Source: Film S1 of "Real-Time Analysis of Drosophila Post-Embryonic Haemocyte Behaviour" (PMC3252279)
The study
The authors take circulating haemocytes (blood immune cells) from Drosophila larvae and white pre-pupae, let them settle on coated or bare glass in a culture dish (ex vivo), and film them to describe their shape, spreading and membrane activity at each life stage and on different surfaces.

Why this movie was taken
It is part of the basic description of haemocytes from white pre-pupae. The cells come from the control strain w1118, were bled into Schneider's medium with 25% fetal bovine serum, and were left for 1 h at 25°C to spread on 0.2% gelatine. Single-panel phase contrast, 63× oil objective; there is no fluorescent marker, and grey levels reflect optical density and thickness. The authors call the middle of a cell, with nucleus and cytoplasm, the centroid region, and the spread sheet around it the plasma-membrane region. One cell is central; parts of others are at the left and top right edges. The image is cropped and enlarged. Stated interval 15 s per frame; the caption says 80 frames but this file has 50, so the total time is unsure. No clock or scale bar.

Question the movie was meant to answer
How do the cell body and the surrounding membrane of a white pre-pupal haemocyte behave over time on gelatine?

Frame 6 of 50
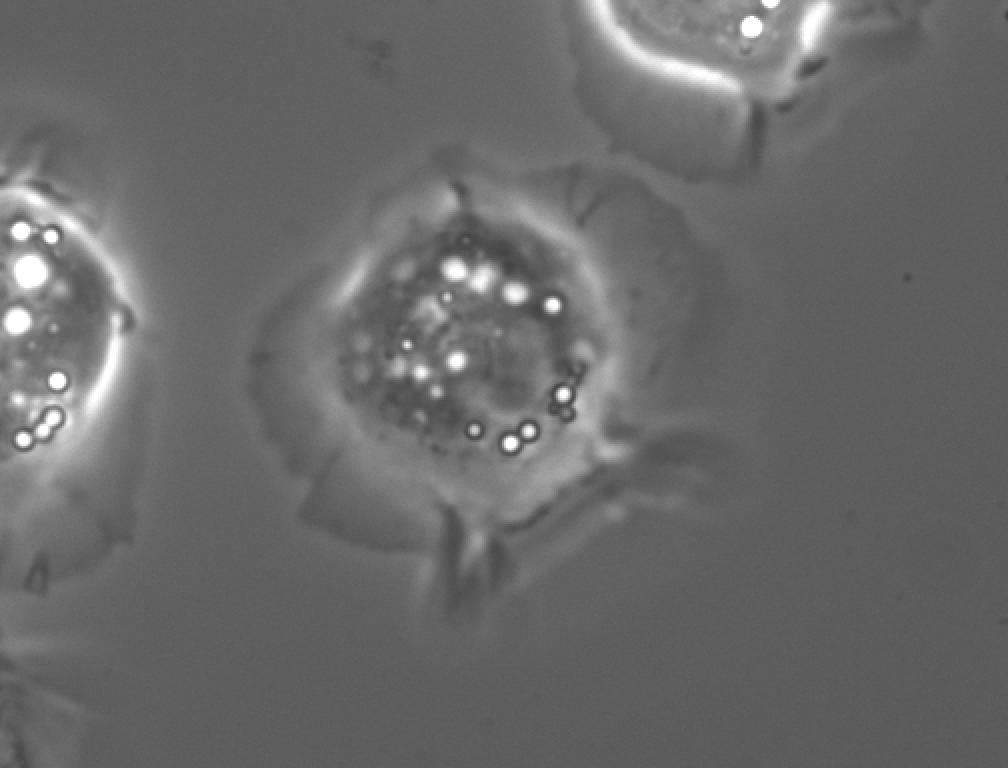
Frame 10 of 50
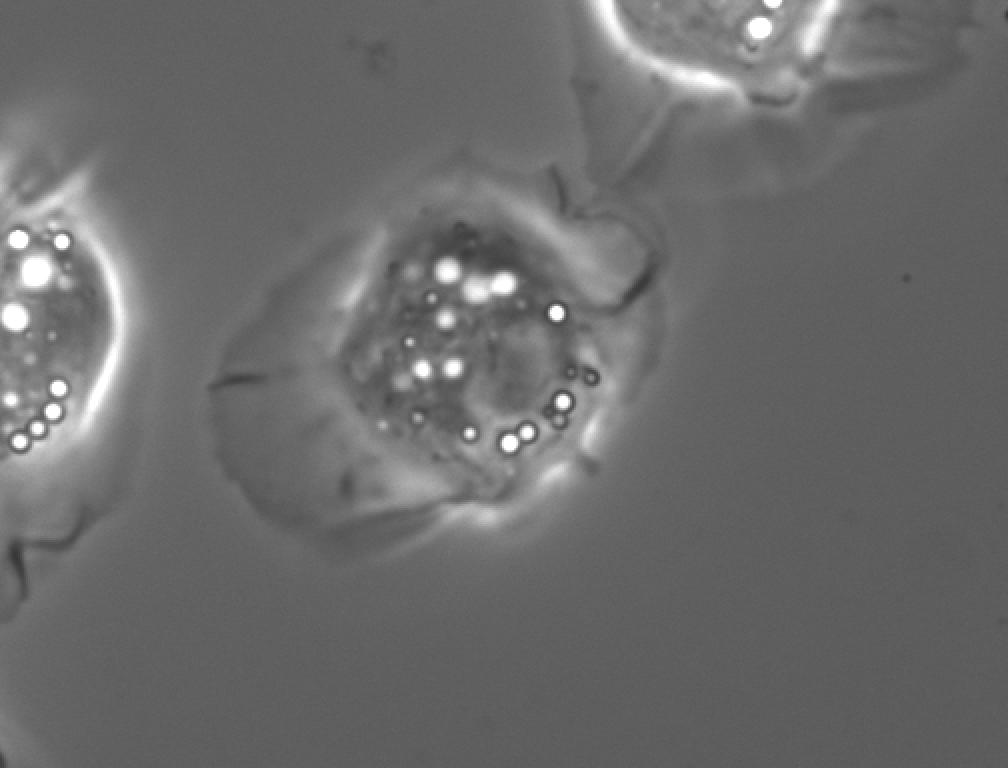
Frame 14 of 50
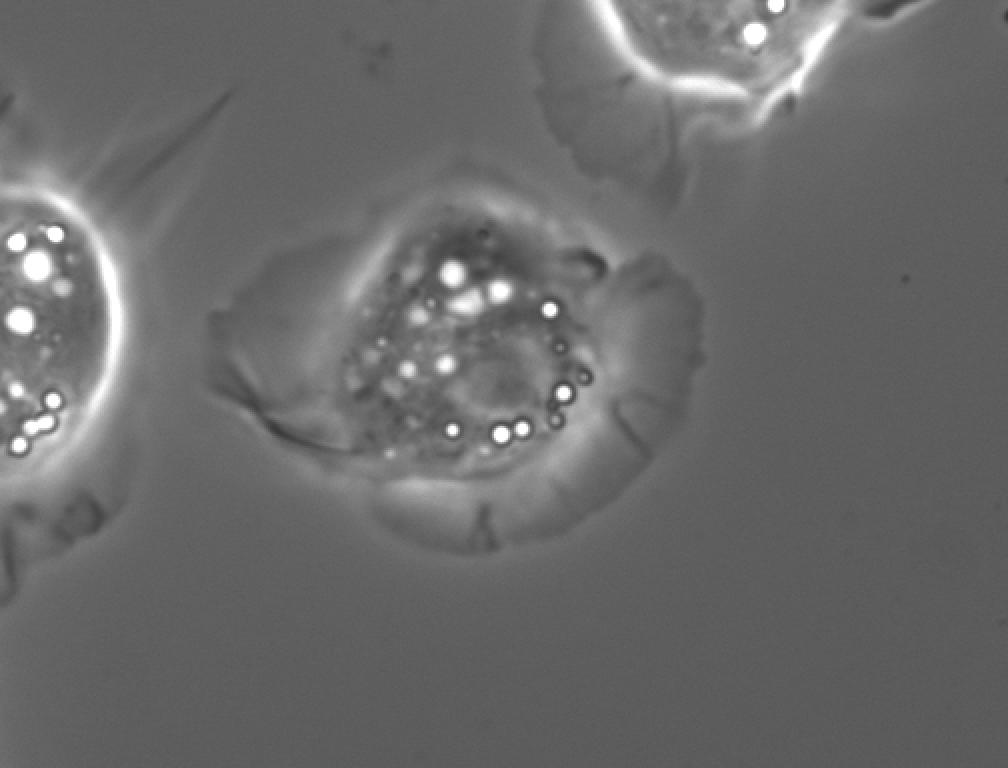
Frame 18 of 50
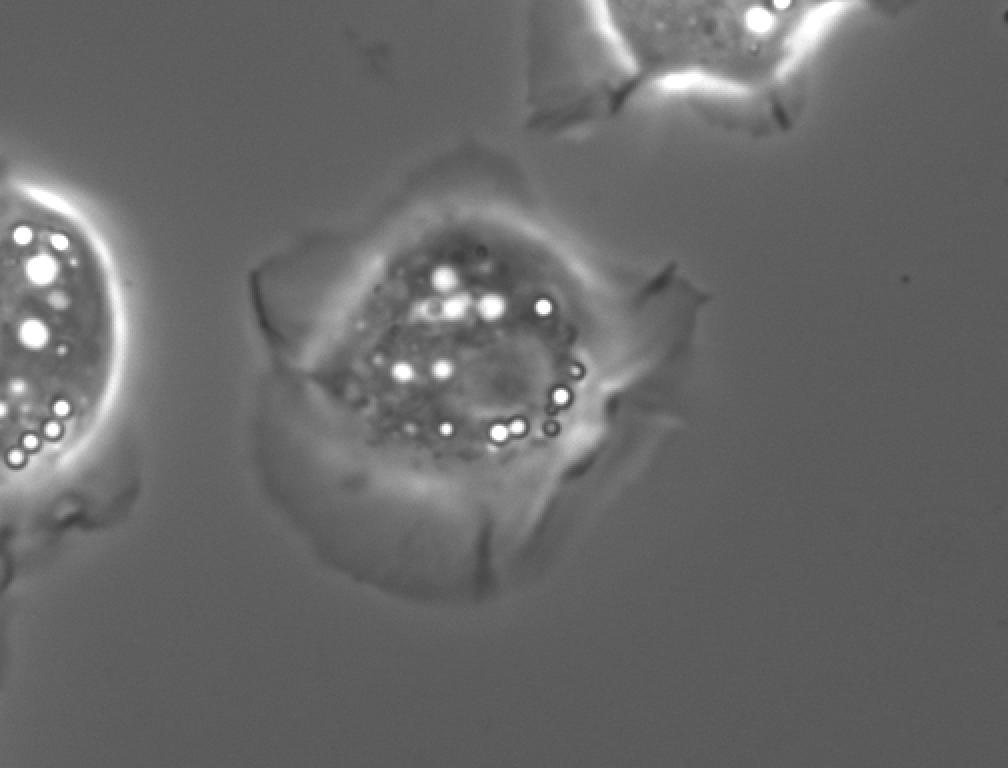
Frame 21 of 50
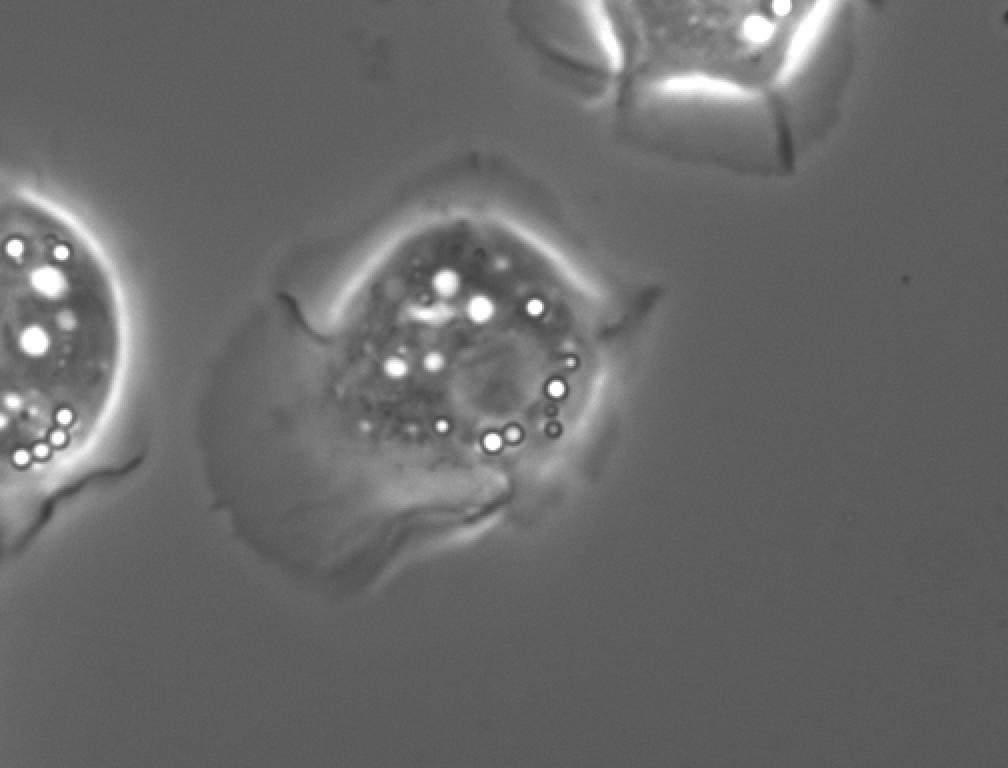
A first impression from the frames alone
Paired collapse fronts start on one flank, but the front crossing the underside travels much farther each time. Seen: the first three collapses start on the right to lower-right flank and send one fold up the right side and another along the underside to the left. The right-hand fold ends at the upper right as a pocket, spike or tuft (frames 8-14, 18-23, 36-43). The other crosses the underside and reaches the left or upper-left flank (frames 8-15, 20-30, 37-43). The fronts do not visibly annihilate at the opposite pole. Inference: the perimeter behaves like an excitable ring with a preferred start site and unequal front ranges. The inequality could reflect a handed cortex, a gradient in adhesion or sheet age, or uneven substrate. The notes describe two-way fronts and the early end at the upper right, but not a consistent difference in range.

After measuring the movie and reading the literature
Blood cell's skirt collapses unevenly between repeated stops
In one fly blood cell, the thin skirt folded in from its right side three times, and each time the fold reached much farther around under the cell than up the right side, ending in roughly the same places.

First, what is untested. The claim needs other resting wild-type cells, dish rotation and adhesion or actin markers. None is available here, and neither of the two mutant cells I could test repeated the pattern. Everything below concerns one cell and three complete collapses.

The cell sits in place on gelatine while its thin skirt repeatedly folds in and regrows. I unwrapped the edge about the cell body and followed the dark folds. In two of three collapses there are clear opposed fronts. The underside front goes from 272 degrees at frame 8 to 168 at frame 19, and from 293 at frame 20 to about 175 at frame 27; the right-hand front stops near 35-55 and then 15 degrees. The underside moves clockwise (-0.24, interval -0.42 to -0.13) and the right flank counterclockwise (+0.24, 0.06 to 0.40); shuffled frames show no bias. The third collapse begins at two notches, and then most of the underside folds in together. In three of three the reach is unequal: about 142 vs 85, 177 vs 35 and 160 vs 50 degrees, from unblinded readings good to 15-20 degrees.

The left end falls at 160-186 degrees in all three; the right end is looser, 15-55. Folds rarely occupy the top in frames 5-45, though they are seen there in frames 1-6, 28-37 and 44-50, and the halo hides part of it. Collapses begin at 310-340, off the middle of the arc between the stops (about 275). An off-centre start between repeated stops therefore accounts for the inequality without different fronts. I give this about 50%. What makes the stops is inference: neighbours face both, contact is visible only in frames 7-9, and a spike already stood at the right stop of cycle 2.

A handed cortex is not supported: neither the Rac1 nor the Rac2 cell has significant bias, and Rac1 fronts converge from both sides. The main cell's whole-ring bias is clockwise, but its cycles are not independent, and two mutant cells are a weak test. Excitability cannot be told from mechanical peeling in phase contrast. Absence of annihilation says nothing when fronts stop before meeting.

The paper says only that the membrane continually changes orientation; its kymographs are radial. Lateral waves and splitting bulges around cell edges are already described (PMC3914813). What remains as new is small: similar start and end places over three collapses of one cell.

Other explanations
1. Stops set by neighbour contact or by pre-existing spikes (about 20% as the main cause; compatible with the best account). For: stops face the left neighbour (near 180) and the upper-right one (near 45-70); lamellae touch in frames 7-9; a spike sits at the cycle-2 right stop. Against: by eye no contact is seen at the right stop in cycles 2-3. Contact was not measured.
2. Substrate or adhesion gradient, or sheet age (about 15%). For: repeated places. Not testable without markers or dish rotation.
3. Chance in one cell (about 10%). Three same-sided long runs have p = 0.25 two-sided even if independent, and they are not independent.
4. Handed cortex (about 5%). For: long front clockwise on screen in 3 of 3 cycles; whole-ring index in the main cell just excludes zero; some S6 folds move clockwise. Against: 0 of 2 other cells show significant bias, S5 -0.03 [-0.14, +0.07], S6 -0.11 [-0.23, +0.05]; S5 fronts converge from both sides near 50 deg. Two mutant cells are a weak test.
Excitable ring: compatible, not tested. Mechanical peeling or buckling of a detached sheet would look the same, and non-annihilation is uninformative because the fronts stop before they could meet.

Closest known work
Nearest opened: PMC3914813 (passages read), Formation of Transient Lamellipodia. It states that spreading cells show lateral waves around their circumference (citing Doebereiner 2006, not opened) and bulges that split and travel in different directions (Machacek & Danuser, not opened), and models whole-lamellipodium collapse as excitable. Same: two-way lateral edge dynamics and collapse cycles. Differs: other cells; no repeated stop places or unequal reach in the passages read. What is left as new: only that in one pre-pupal haemocyte three successive collapses had similar start and end places and the same long side.
PMC3863427 (passages read): same haemocyte system and morphology classes; active ruffled membranes at varied angles; no fronts in the passages read.
PMC6413885, PMC7380942, PMC6799977, PMC5481797: abstract openings only; waves or fronts of actin or Rho GTPases elsewhere.

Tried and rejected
Automatic outer-edge tracing: caught on the phase halo; discarded. Automatic ridge tracing: locked onto static radial folds near 231 deg in cycles 1 and 2; replaced by per-frame peak lists. First unwrap used the lamella centre; redone about the body centre. Handedness: 0 of 2 other cells significant. Body rotation as cause: -8 deg in the main cell; S5 +23 deg and S6 +5 deg, not corrected for in the S5/S6 direction index. A check failed on an indexing error and was rerun as a check. Neighbour contact judged by eye only. Neighbouring cells at the frame edges were not measured.

